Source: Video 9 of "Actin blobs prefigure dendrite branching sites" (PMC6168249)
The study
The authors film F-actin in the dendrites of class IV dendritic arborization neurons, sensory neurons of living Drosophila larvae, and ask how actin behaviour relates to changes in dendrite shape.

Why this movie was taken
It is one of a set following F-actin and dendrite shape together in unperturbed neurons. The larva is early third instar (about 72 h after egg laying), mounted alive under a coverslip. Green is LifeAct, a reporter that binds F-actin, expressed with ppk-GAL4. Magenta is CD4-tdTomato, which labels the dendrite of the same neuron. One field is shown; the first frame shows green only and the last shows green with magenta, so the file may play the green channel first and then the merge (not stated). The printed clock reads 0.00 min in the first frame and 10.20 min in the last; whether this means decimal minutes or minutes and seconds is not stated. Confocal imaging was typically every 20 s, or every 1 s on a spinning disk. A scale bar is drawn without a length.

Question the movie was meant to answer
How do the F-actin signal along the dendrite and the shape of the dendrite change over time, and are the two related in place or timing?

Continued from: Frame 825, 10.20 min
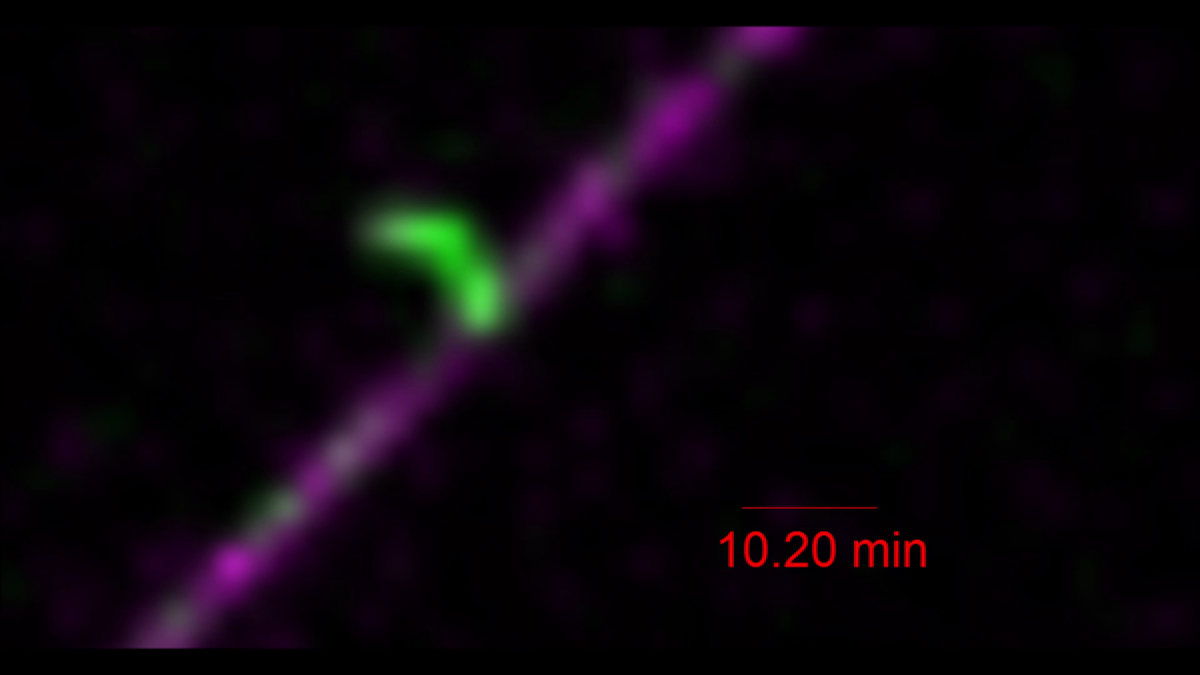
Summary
A class IV neuron remodels F-actin continually inside a stable parent dendrite, and here one local build-up led to a new side branchlet. At 0.00 min the membrane label showed an unbranched shaft with uneven F-actin. Mid-shaft F-actin was weak until about 1 min, rose clearly by 1.51 min and stayed as an elongated patch until 3.40 min. It compacted at 3.77 min. At 4.15 min it brightened sharply, and F-actin and membrane bulged together; a short membrane-bound process followed by 4.52 min. The process then stalled while F-actin at its base peaked near 5.66 min and fell by about half by 6.42 min, to roughly the level before outgrowth. The branchlet persisted with less F-actin. A second base burst appeared by 8.30 min, the tip gained F-actin and moved outward by 9.06 min, and the process filled, bent and was about a third longer by 10.20 min. Local filament assembly, with turnover during pauses, would explain this; LifeAct does not identify the nucleator. Other shaft patches came and went without branches.

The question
The movie answers partly. F-actin and shape are related in place: the 1.51–3.77 min patch lies where the process emerges at 4.15–4.52 min. They are related in timing too, since sustained enrichment precedes visible outgrowth by about 2.5 min, and CD4-tdTomato shows no clear bulge there through 3.77 min. The final burst and the bulge cannot be ordered, because both channels change within one 23 s interval. From 4.15 min on, CD4-tdTomato is detectable in the process at every sampled time, faintly in several, so the F-actin outline reports a real branchlet. The link is loose afterwards: the 5.29–5.66 min base peak brings no extension, whereas the 8.30–9.06 min burst accompanies renewed growth. One branchlet shows sequence, not cause. No clear retraction was seen, only a slight shortening at 5.29 min that may be movement of the shaft.

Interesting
First, base and process gained F-actin together from 7.92 to 9.06 min, and tip F-actin rose across a dim gap before the base faded at 9.44 min. Base and tip may be separate assembly sites, perhaps sharing monomers. Confidence is moderate for the order and low for the mechanism. Photoactivated actin, imaged faster with a nucleator marker, could test it.

Second, the branchlet neither grew nor withdrew much from 6.42 to 8.30 min, when LifeAct in the process was lower but still above the typical shaft level. A small stable filament pool, or adhesion to epidermis or matrix, might hold it. Persistence is fairly certain; the cause is a guess. Local actin depolymerisation and an adhesion marker would help.

Third, the shaft on one side of the branch held nearly twice the LifeAct of the other side through almost all of the movie, while its membrane label was no stronger, yet no branch left it. The branch arose between the two stretches. Resting F-actin level may matter less for outgrowth than a local burst. Confidence is good for the difference, though unequal focus could add to it, and low for its meaning. Imaging with a cytosolic volume marker, and many branch events scored along such stretches, could test it.

